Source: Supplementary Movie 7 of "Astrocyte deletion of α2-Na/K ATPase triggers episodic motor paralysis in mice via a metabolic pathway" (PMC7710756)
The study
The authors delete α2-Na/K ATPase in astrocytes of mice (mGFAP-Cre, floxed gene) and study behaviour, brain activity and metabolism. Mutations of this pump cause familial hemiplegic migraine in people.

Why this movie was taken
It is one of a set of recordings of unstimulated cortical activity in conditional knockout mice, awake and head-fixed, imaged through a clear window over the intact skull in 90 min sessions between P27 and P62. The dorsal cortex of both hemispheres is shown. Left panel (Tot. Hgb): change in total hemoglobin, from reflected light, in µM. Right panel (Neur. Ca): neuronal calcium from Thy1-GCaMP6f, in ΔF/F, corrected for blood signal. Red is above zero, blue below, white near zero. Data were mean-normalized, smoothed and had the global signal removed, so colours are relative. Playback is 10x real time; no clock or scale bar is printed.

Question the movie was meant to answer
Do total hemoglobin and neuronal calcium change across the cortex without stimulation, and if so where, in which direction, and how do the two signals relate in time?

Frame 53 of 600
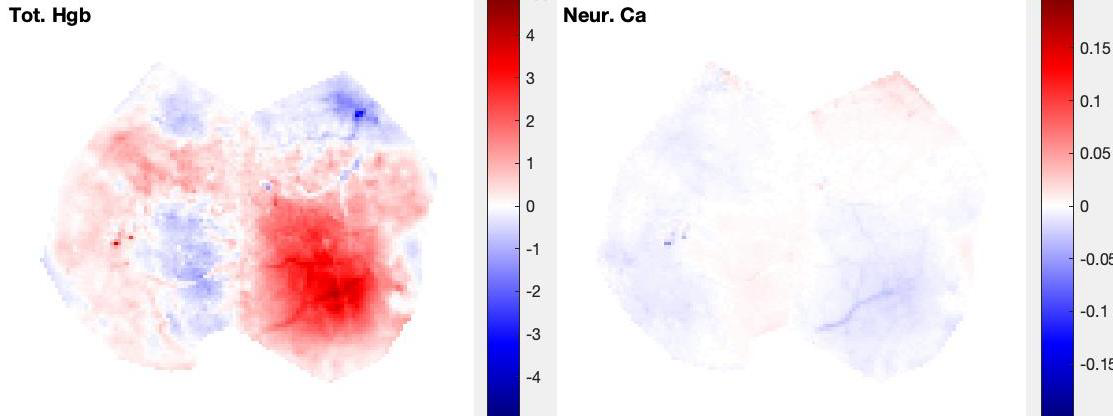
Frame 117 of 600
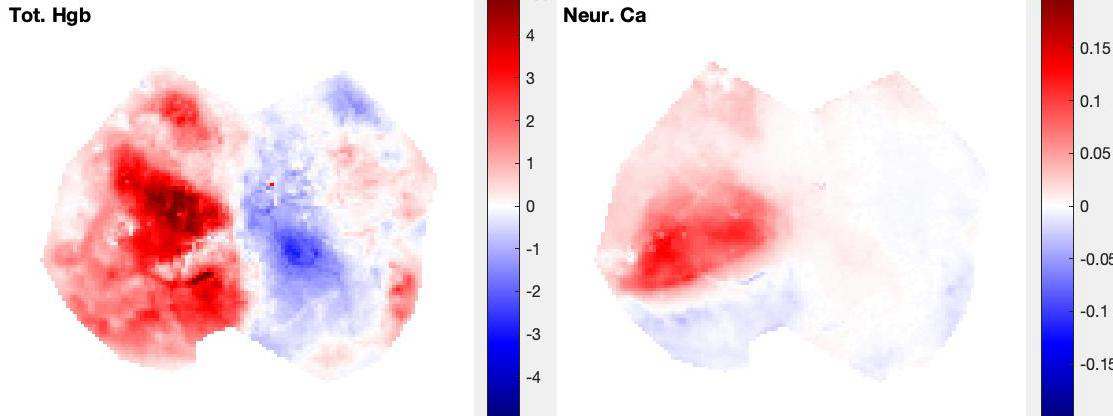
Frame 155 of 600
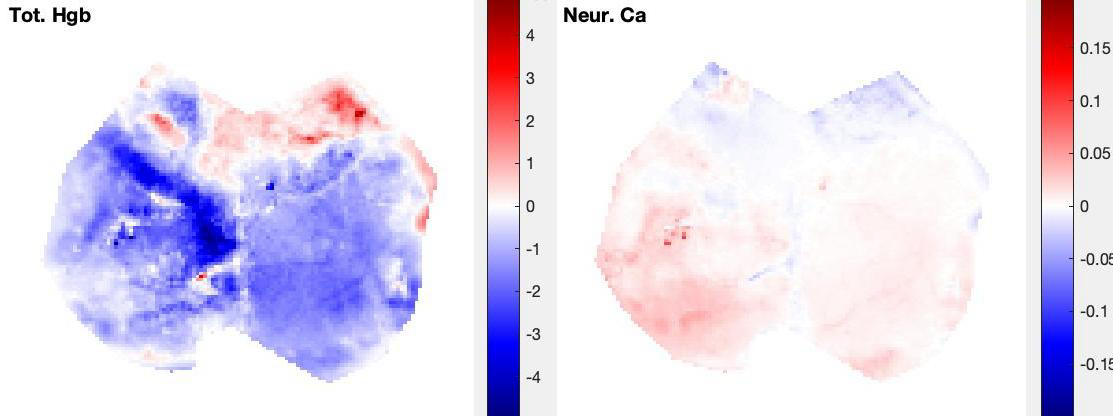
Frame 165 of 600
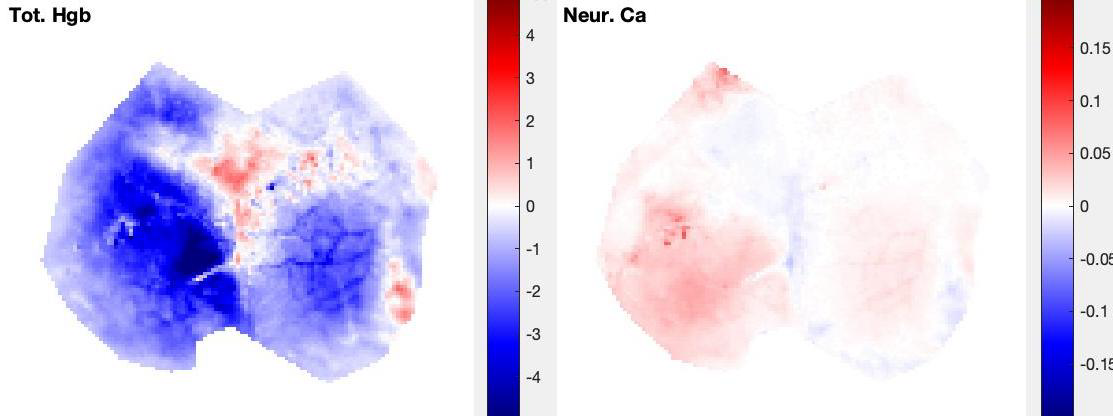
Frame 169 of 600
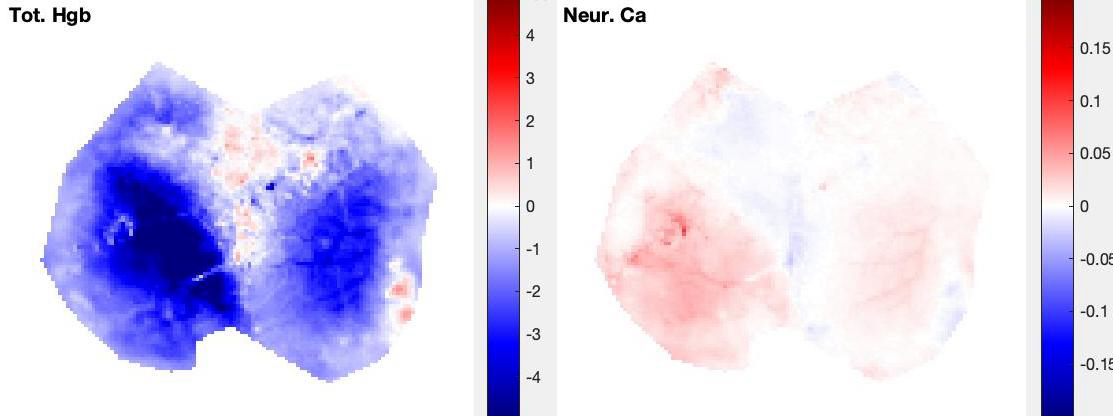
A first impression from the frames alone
A spontaneous one-sided neuronal calcium wave carries a small blood dip at its edge and a large dilation behind it. Without a stimulus, Thy1-GCaMP6f rises above 0.1 ΔF/F at one frontal pole, sweeps backward in about 45 frames and stops at the midline. Hemoglobin dips about 0.5 µM at the edge, then rises beyond 4 µM. This fits spreading depolarization. Reduced α2 is known to favour evoked spreading depolarization, but an unprovoked event in an awake animal would be stronger. One event without controls does not prove α2 loss caused it.

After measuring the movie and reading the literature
Unprovoked one-sided spreading depression in a knockout mouse
In an awake mouse lacking an astrocyte ion pump, a slow wave of neuronal calcium crosses one hemisphere from front to back without any stimulus, with a brief fall in blood content at its edge and then a rise and a long fall; this is the event the paper itself reports and labels spontaneous spreading depression number 3.

What cannot be tested comes first. No DC or potassium recording covers this wave, its only EEG lead was over the other hemisphere and normal, and no control movie was supplied. Depolarization here, and its cause, are inferred.

What is seen is clear. Neuronal calcium rises first at the left frontal pole (median onset frame 88) and reaches the posterior margin near frame 132, at one second per frame. It recruits 79% of the left hemisphere and 1.4% of the right, and onset times fit a moving front with R2 of 0.98. The front travels at about 8.4 mm/min, which suits spreading depression.

Blood follows in order. Aligned to each pixel's calcium onset, hemoglobin drops by 0.61 µM, rises to a mean of 1.9 µM at 11 s, then falls to -2.4 µM near 64 s. Time-shifted sweeps (107, then 122) and shuffling onsets among pixels do not reproduce the dip. It is brief and relative: three seconds after onset it no longer exceeds the shifts, and 16% of pixels lack it. Posterior cortex on the same side fills with blood 20 s or more before the front arrives, so dilation is not only behind the wave.

Blood leaks into the calcium channel with opposite sign. That cannot make the main wave, but accounts for the weaker hump at frames 155-185. Whether the dip is constriction or a scattering change from swelling is untested.

The calcium wave recurs in 4 of 4 other calcium movies. The dip beats every shifted sweep in all four, but Movie 8 only just, and Movies 8 and 10 start after the wave began. These five events come from two mice. In 3 of 3 movies with calcium and EEG, slow deflections accompany a wave on the lead's side.

The paper reports this as its main imaging result: seven spontaneous events in knockouts and none in 81 control hours. This one is sCSD3, left, anterior to posterior, plotted in Supplementary Figs 7c and 8d. The control count that the first reader wanted is in print. The paper's speeds for it, 12.7-13.3 mm/min, exceed mine, perhaps through line fitting to row averages.

The text I found does not describe the edge dip. Evoked CSD in mice already shows a flow fall, then a rise, and spontaneous CSD was published in another migraine mouse in 2019. The finding is sound but already explained, so I score it low.

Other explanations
1. Blood contamination of calcium (under 2% for the main wave). For: in the quiet hemisphere calcium and hemoglobin are anticorrelated (r about -0.83 at frames 84-200), about -0.003 to -0.005 ΔF/F per µM. Against: in the wave both rise together and calcium is about nine times the predicted leakage and of opposite sign. It does explain the later calcium hump at frames 155-185: predicted rise 0.009, measured 0.008.

2. Whole-field blood swings producing the dip (under 3% in this movie). Against: 107 and 122 time-shifted sweeps and 200 pixel shuffles fail to reproduce it. For Movie 8 alone this rival is not well excluded.

3. Light scattering from swelling, or fluorescence reaching the reflectance channel, producing the dip (about 25%). For: no separate scattering measure exists. Against simple leakage: in this movie hemoglobin has reversed while calcium is near its peak.

4. Seizure spread (about 2%): a single slow front followed by a long hemoglobin fall argues against it.

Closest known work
PMC7710756 (opened): the source, the same event.
PMC10454766 (opened): nearest for the dip. Evoked CSD in mice; with high K+ an initial flow fall, then a rise, and it cites Ayata's scheme of constriction, dilation and oligemia. It also reports that NMDA-evoked CSD lacks the initial fall. Differs: evoked, flow only.
PMC6952313 (opened): spontaneous CSD in FHM3 Scn1a L263V mice, 50 events in 601 h, published 2019. Differs: other gene, electrical recording, all visual to motor cortex.
PMC7262908 (opened): KCl-evoked CSD with G-CaMP7 in Atp1a2 heterozygotes, anesthetized.
PMC3121757 and PMC6240030 (abstract openings only): FHM2 knock-in mice, CSD susceptibility.
Left as new: only the measured dip at calcium onset in these spontaneous events.

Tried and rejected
A second left-sided calcium hump (frames 155-185) as a second neuronal phase: it matches blood leakage in size. A small patch of right-hemisphere calcium onset: isolated, vessel-like, probably leakage. Hemoglobin row-peak slope as a speed: broken by the early posterior filling. A later dip window (2-3 s after onset): fails in Movies 7 and 8, passes in 9-11. The initial right-sided engorgement, which carries no calcium wave, was not pursued. In Movies 8 and 10 recording starts after wave onset, so baselines are incomplete.

